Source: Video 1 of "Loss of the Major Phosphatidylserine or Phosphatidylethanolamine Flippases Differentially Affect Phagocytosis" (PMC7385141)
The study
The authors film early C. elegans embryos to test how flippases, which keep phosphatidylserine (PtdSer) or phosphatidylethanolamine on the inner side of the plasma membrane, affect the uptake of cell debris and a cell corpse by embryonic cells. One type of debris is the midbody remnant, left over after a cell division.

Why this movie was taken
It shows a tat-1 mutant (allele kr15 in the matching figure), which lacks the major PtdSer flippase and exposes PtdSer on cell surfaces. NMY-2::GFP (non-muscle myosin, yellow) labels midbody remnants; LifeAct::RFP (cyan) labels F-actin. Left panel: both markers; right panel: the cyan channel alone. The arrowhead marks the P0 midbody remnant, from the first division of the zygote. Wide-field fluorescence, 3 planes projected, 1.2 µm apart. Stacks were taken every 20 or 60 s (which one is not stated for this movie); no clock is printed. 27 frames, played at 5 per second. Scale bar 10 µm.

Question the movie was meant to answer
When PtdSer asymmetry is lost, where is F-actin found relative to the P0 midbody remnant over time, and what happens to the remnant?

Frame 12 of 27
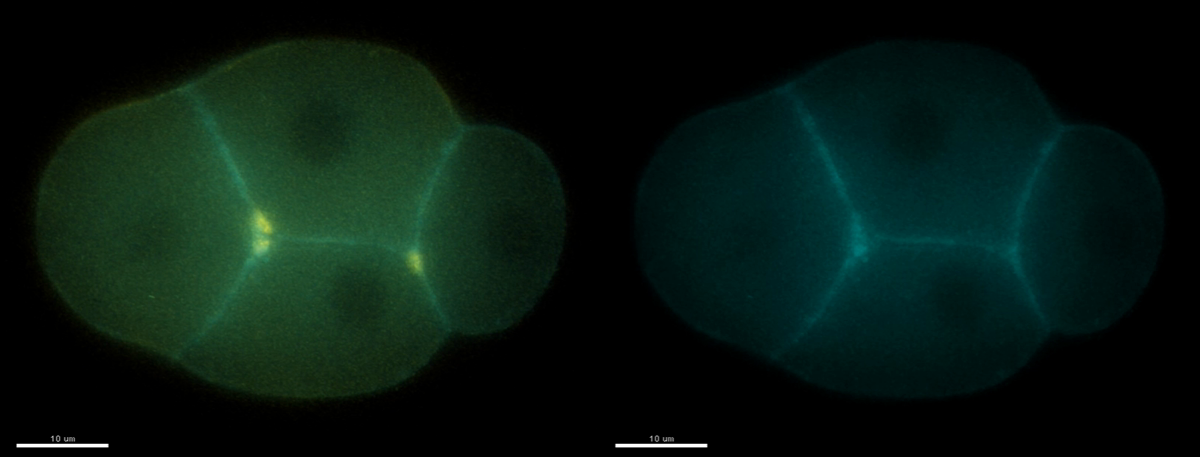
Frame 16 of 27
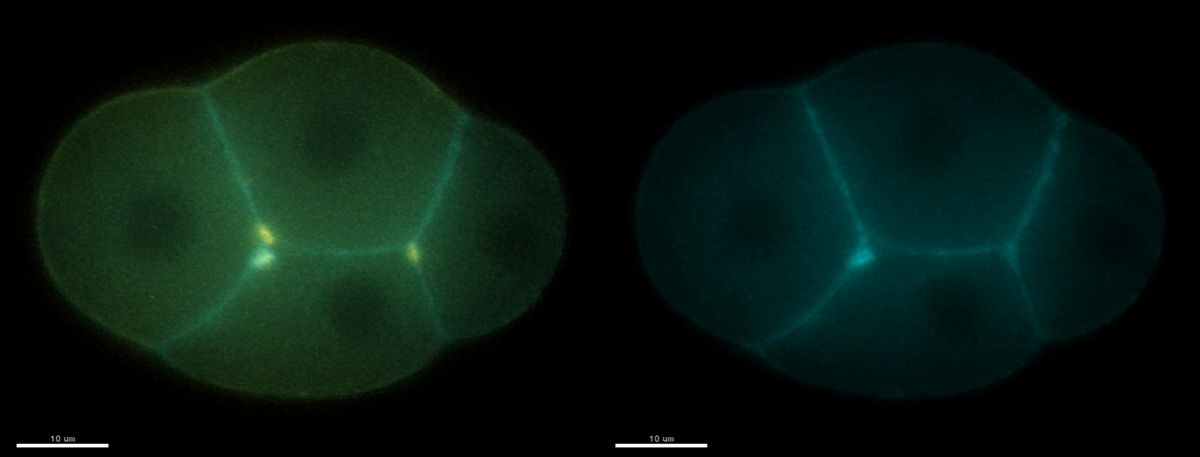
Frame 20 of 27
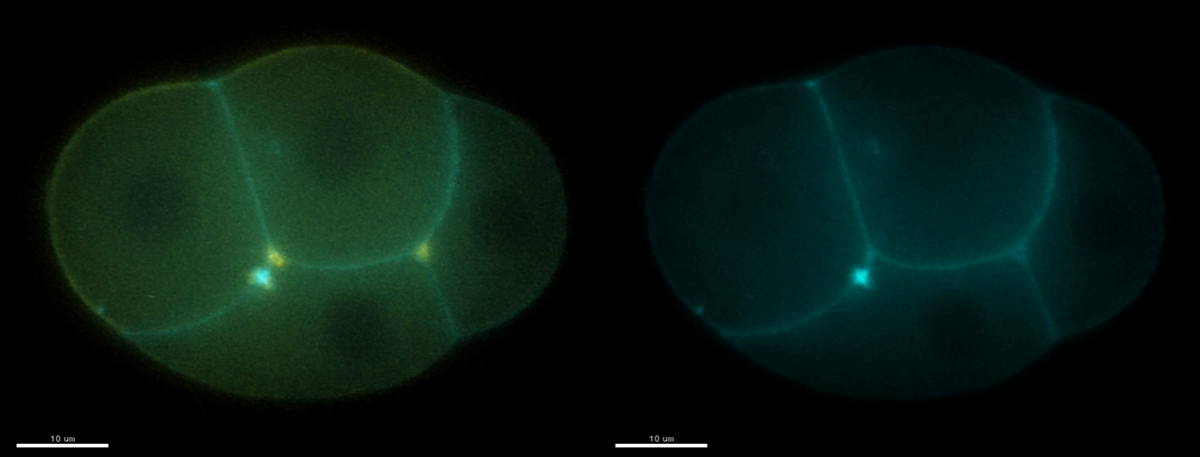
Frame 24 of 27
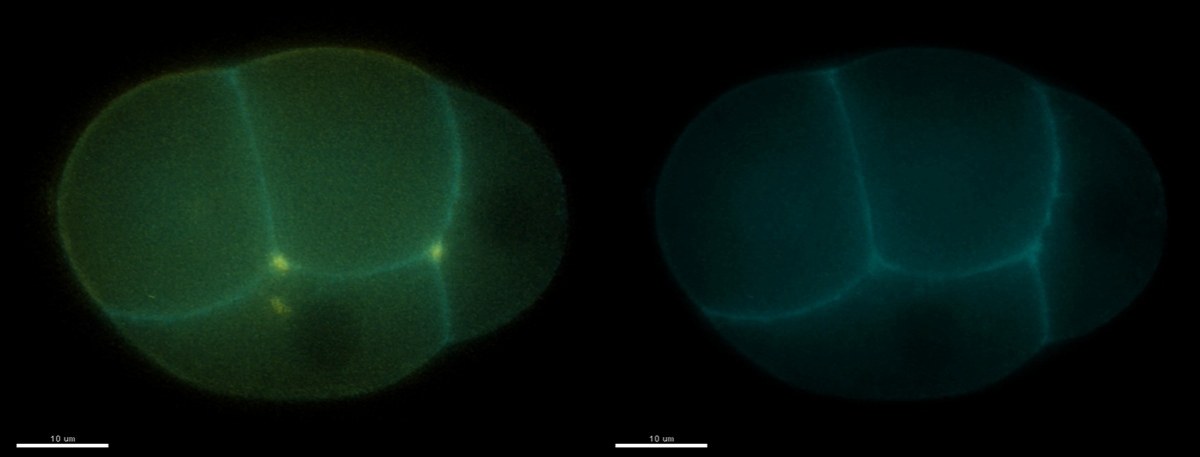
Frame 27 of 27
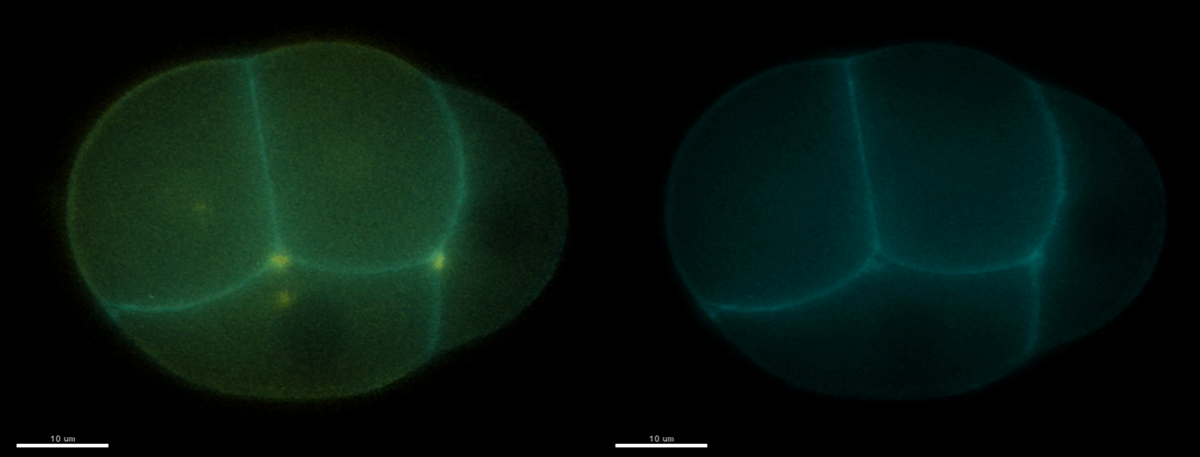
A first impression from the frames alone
F-actin is densest between the separating halves, then forms a beaded bar. Seen: LifeAct peaks between the NMY-2 lobes and then extends as a beaded bar across the contact, with NMY-2 near its ends. Known: simple cups would be expected to line the cell-facing sides of the cargo as well. Inference: the actin may sit in closing necks behind each piece, or form two opposed tails that push the pieces inward. The split could therefore be driven by pushing or neck closure rather than by pulling alone. Wide-field blur and saturation could hide thinner actin around the outer ends.

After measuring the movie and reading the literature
Actin lies between two halves of split debris
In the one filmed worm embryo where two cells split a piece of division debris, most of the visible actin lay between the separating halves and hardly any beyond their outer ends; what the actin does there was not tested.

The tests that would settle mechanism cannot be run on this movie: no membrane marker, no actin perturbation, and frames about 20 s apart. What follows is about position only, in one event in one embryo.

The P0 midbody remnant between ABa and EMS separates into two pieces, one entering each cell. In frame 22 the outer NMY-2 peaks are about 4.2 um apart and 91% of the LifeAct along the axis lies between them, in three beads, with 3% and 6% beyond. The result holds over 20 axis and width choices, 0.87-0.93. Frame 21 gives 73% but is saturated at its centre. Frame 20 proves nothing because the lobes overlap. Complete cups, simulated, would put about half the actin outside and leave the midpoint empty in frame 22. By frame 23 the burst is nearly over.

Several measurements temper this. Actin clearly trails only the ABa piece; at the EMS piece the bead is within 0.3 um of NMY-2, and Fig. 1B shows actin reaching alongside it. The ABa-side bead lies on a weak inner NMY-2 peak, so some actin may coat stretched remnant; using that peak as the boundary drops the share to 56%. A colour delay of a whole frame would drop it to 55%; the delay is unstated, although the stated green-then-red order points the other way. Before splitting, actin shows no consistent offset.

Repeats are thin. None of three other movies can test it; the tat-5 movie has no burst and no uptake. One other tat-1 panel is compatible (Fig. S1A). Two of two control single uptakes show actin on the contact-facing side (Figs 1A, S2A), by eye. If representative, the bar is two ordinary events placed back to back.

My best guess, about even odds, is closing-phase actin of two opposed cups. The authors earlier linked bright actin to closure, and constriction at closure is known in macrophages. Pushing tails (comets exist here) and actin on stretched remnant remain open. That actin drives the split is untested.

The source paper pictures the event (Fig. 1B), describes actin on both sides in six embryos, and draws simple cups. What is left as new is a measured position in one event: real, modest, and most likely a case of known cup actin.

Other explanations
1. Opposed pushing actin tails, about 18%. For: comets of 0.22 +/- 0.10 um/s exist in one-cell embryos; one ABp streak moved about 4 um between frames 18 and 19 (one step only, 0.2 um/s if 20 s per frame). Against: actin almost gone by frame 23; EMS piece moves only about 1 um more by frame 24; ABa piece cannot be followed after frame 23.
2. Actin around or in a stretched, tubulated remnant, about 18%. For: inner NMY-2 peak coincides with a bead; remnant is convoluted. Against: the central bead has little NMY-2.
3. Complete cups with dense overlap, about 6%. Disfavoured in frame 22 by the simulation, not in frame 20; thin outer actin cannot be excluded.
4. Delay between colour stacks or display artefact as the main cause, about 8%. Stacks are sequential, delay unstated. A near-full-frame delay would remove the excess inside, but 'green and red' order, if literal, would make actin lead, and two displaced cups would not give a bead at the midpoint. Registration and saturation are excluded for frame 22.

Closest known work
Nearest: PMC7385141 (source, opened): pictures the event and reports two-sided actin in n=6. Left as new: only the measured position between the pieces, in one event.
PMC5087666 (opened): actin enriched at the P0 midbody just before uptake, departure taken as closure; single uptake; no position in passages read, figures not viewed.
PMC8585483 (opened): actin teeth and myosin-II constrict targets, power closure, appear in partial eating; macrophages, soft beads, one eater.
PMC2323969 (opened): actin comets in early C. elegans embryos; cargo unknown.
PMC6639393 (opened): actin-rich protrusions surround midbodies entering HeLa cells; no split between two eaters.
PMC9536838 (opened): search terms for scission gave no match; abstract describes germ-cell lobes eaten by neighbours.
PMC8590015 (abstract only): actin reorganisation at forming macropinosomes.

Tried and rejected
Rejected: complete cups in frame 22 (simulation); saturation and misregistration; repeated frames; axis or strip-width choice. Not rejected: overlap in frame 20; actin on stretched remnant; part of the effect from colour delay. Withdrawn from my first version: 'behind both halves' (weak on EMS side); '3 of 3 panels agree'; 'delay cannot explain'. Videos 2 and 3 cannot test the claim. Searches 21, 28, 30, 31 for two eaters splitting one target with actin between gave no match, which is weak evidence of absence.

